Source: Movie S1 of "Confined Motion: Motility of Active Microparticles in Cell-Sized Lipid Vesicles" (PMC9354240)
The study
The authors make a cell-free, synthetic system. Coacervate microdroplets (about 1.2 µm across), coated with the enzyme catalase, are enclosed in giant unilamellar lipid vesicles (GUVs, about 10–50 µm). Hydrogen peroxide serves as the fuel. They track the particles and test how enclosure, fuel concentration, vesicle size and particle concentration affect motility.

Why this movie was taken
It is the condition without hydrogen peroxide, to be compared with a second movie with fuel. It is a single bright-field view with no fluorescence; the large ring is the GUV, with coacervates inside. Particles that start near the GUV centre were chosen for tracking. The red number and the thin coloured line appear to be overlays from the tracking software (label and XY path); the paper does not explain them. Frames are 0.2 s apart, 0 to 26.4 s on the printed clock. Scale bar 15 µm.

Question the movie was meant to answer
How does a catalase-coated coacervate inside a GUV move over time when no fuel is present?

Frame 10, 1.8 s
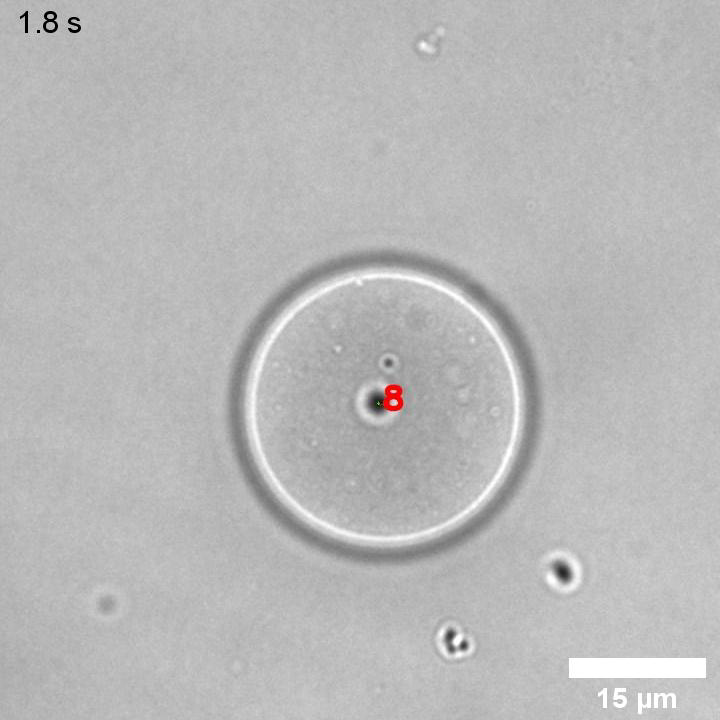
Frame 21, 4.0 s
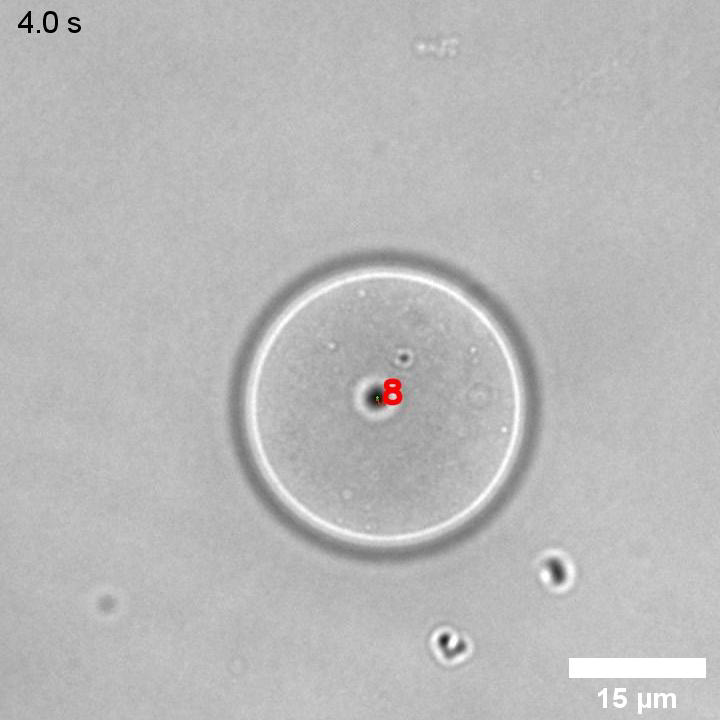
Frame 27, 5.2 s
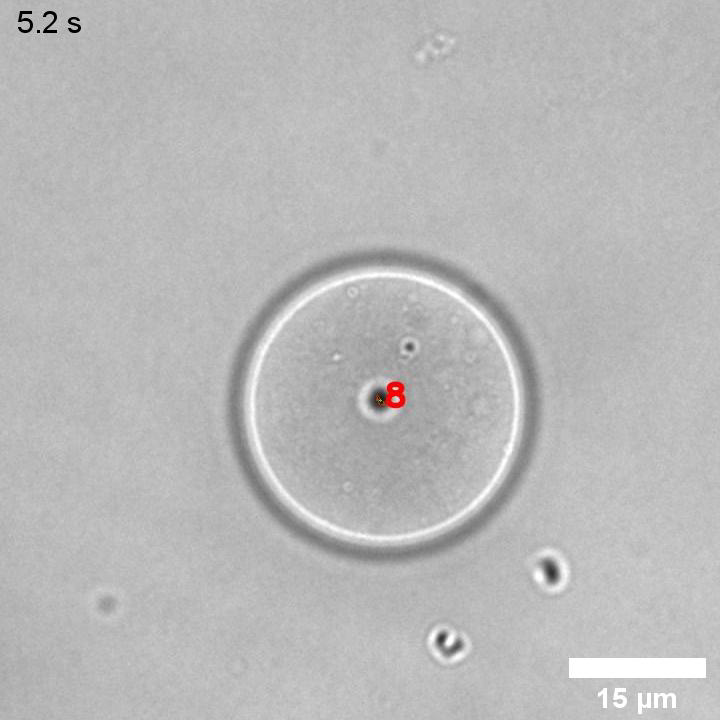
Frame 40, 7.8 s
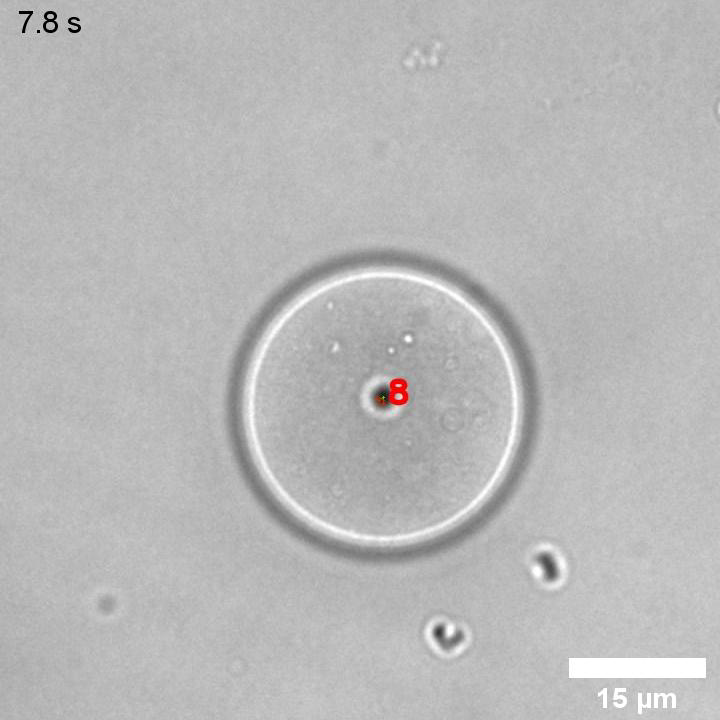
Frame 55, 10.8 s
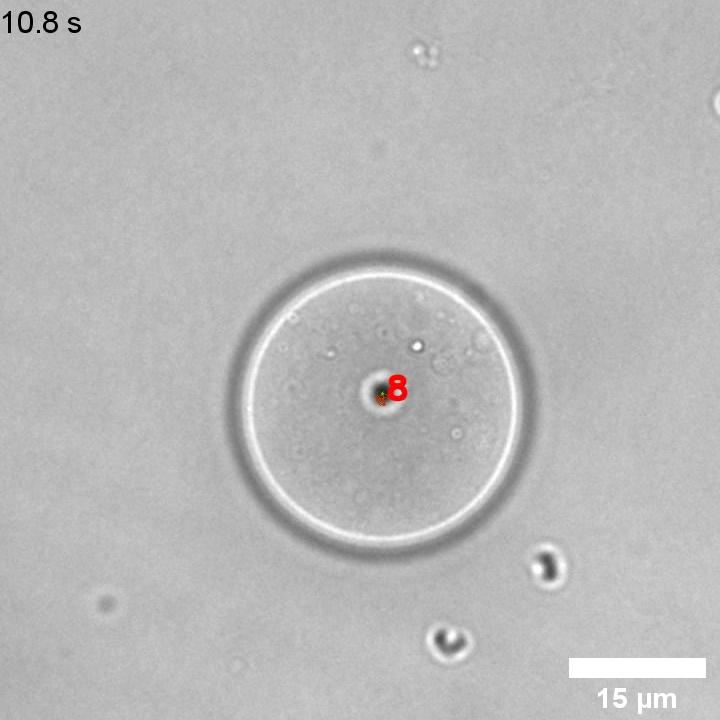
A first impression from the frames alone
A small lumen body seems to stay near the membrane for many seconds, sliding along its curve. A small bright body lies about 1-2.5 µm inside the bright rim from about 1.8 s. By about 9.8 s it appears several micrometres farther along the arc, at a similar distance from the rim. A similar bright body occupies nearly the same stretch of rim from about 15.8 to 23.2 s. Earlier notes reported edge contact only at 25.4-26.4 s and called it transient. A free body with water-like mobility should also wander inward and out of focus over such times. Lasting closeness to the rim would suggest weak membrane attachment that still allows sliding, or reduced mobility normal to the wall (inference). The frames are sampled and the body is unlabelled, so these may be different bodies passing the same place. If real, the membrane may act as a weakly attractive surface for small particles, a form of confinement the centre-selected track could not show.

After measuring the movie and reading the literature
Small body wanders near a vesicle's membrane
One small body (1 tracked, in 1 movie) stayed within 3 µm of the vesicle edge for about 20 seconds, which free diffusion gives in roughly a fifth to a half of simulated runs, so sticking to the membrane is not needed, although its long run along the edge remains unusual and unexplained.

The first reader saw a small bright body just inside a vesicle's upper rim at several times and suggested weak attachment that still allows sliding. Two needed tests are missing: focal depth was not calibrated, and no label or inert bead shows what the body is.

What is seen: with the rim fitted in every frame, the sightings link into one path from 1.6 to 23.2 s. This is one body in one movie. It stays 0.3-2.95 µm inside the bright rim and covers 8.6 µm of arc. It is a sharp spot in 73 of 109 frames; identity through its blurred spell (frames 56-74) is inferred.

Staying near the edge is ordinary. In simulated free diffusion, 20-54% of runs stayed as shallow for the whole period; for the sharp early part (frames 9-51) 62-81%, for frames 77-111 19-24%.

Attachment is not supported, but not strictly excluded. Against it: while its projected depth stays at 1.5-1.9 µm (frames 19-28), the body flips between sharp spot and blurred ring, yet it is sharp at both 0.44 and 2.95 µm. A body held on the sphere should have one focus per depth on a given hemisphere. Simulated wells of 4-6 kT seldom gave its depths. For it: if the focal plane were 6.25 µm off the equator with ±2 µm focal depth, a held body could cover 71 of 73 sharp frames, and sharp frames are rarer at shallow depth. A 2 kT attraction is also allowed. The mobility, 0.2-0.3 µm²/s, is not low.

One measurement goes against plain diffusion. Only 0-1.5% of free runs match the arc run of frames 9-51, and 1-10% that of frames 9-117; jointly with shallow depth at most 1.6%. Tangential displacement over 2-5 s is in excess at p about 0.01, and the 5-s radial/tangential ratio is in the lowest 2-4%. These values come from one track chosen after the fact. Other bodies do not share the motion, so bulk rotation is unlikely; local flow is untested.

Movie S2 cannot test sliding; a near-rim ring gave a peak in 30 of 133 frames. The paper tracks centre-started coacervates, and in the text and figures opened, including the no-fuel Figure S11, it does not report rim residence. Slower diffusion near a wall is established (PMC4600737); driven sliding on an inner leaflet is published (PMC12931262). Most likely this is ordinary near-wall Brownian motion (about 70%), its cause inferred.

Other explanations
A. Firm attachment with sliding (about 5%): 4-6 kT, 0.4 µm wells reach the mean in-focus depth (1.60 µm) in 1-3% of runs and the maximum in 2-8%, against 33% and 53% without a well; but that simulation assumes an equatorial plane and ±1.2 µm focus, and off-equator focus could rescue depth range. The spot-ring flips at fixed depth argue against it unless focus itself jittered. B. Weak attraction, about 2 kT (about 8%): reaches mean depth in 11-12%, maximum in 26-27%; not excluded, not needed. C. Local flow along the wall (about 15%, could act with diffusion): explains the arc run (tangential MSD excess at 2 and 5 s, p about 0.01); other in-focus bodies, mostly deeper, do not share it (correlation -0.17, 255 pairs from a few tracks), against bulk rotation but not local flow. D. Identity swap in frames 56-74 (about 10%): each sharp piece still shows near-rim wandering. E. Drift or rim-fit artefact: rejected.

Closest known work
Nearest: PMC4600737 (opened, passages): simulation; restates that Brownian diffusion is slower near a no-slip wall (Lorentz); same physics, flat solid wall. PMC12931262 (opened, passages): encapsulated magnetic particle slides along the inner leaflet; same geometry, but driven. PMC9354240 (source, opened): same vesicles, wall-linked restriction of centre-started coacervates. PMC8517973 (opened, passages): tethered nanovesicles on a supported bilayer. PMC9813155 (opened, passages): trapped beads pressed on GUVs. PMC9407364 (opened, passages): motile bacteria in vesicles. PMC10733302 (abstract): active rods cluster at vesicle walls. Left as new: only one unlabelled example of near-rim wandering with an unexplained arc run.

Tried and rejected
Nearest-neighbour linking split the track at each defocus. My first claim, that the in-focus depth range alone excludes attachment, failed when any focal plane was allowed and is withdrawn. Near-rim step comparison is inconclusive: radial/tangential variance ratio 1.17 at 1-2.5 µm (n=45, largely this body) but 0.69 below 1 µm (n=13); apart from this body only 2 near-rim tracks, 11 steps, radial D 0.016 and tangential 0.787, which go against isotropy but are too few. Bulk rotation not seen. First S2 rim fit was poor early and redone.

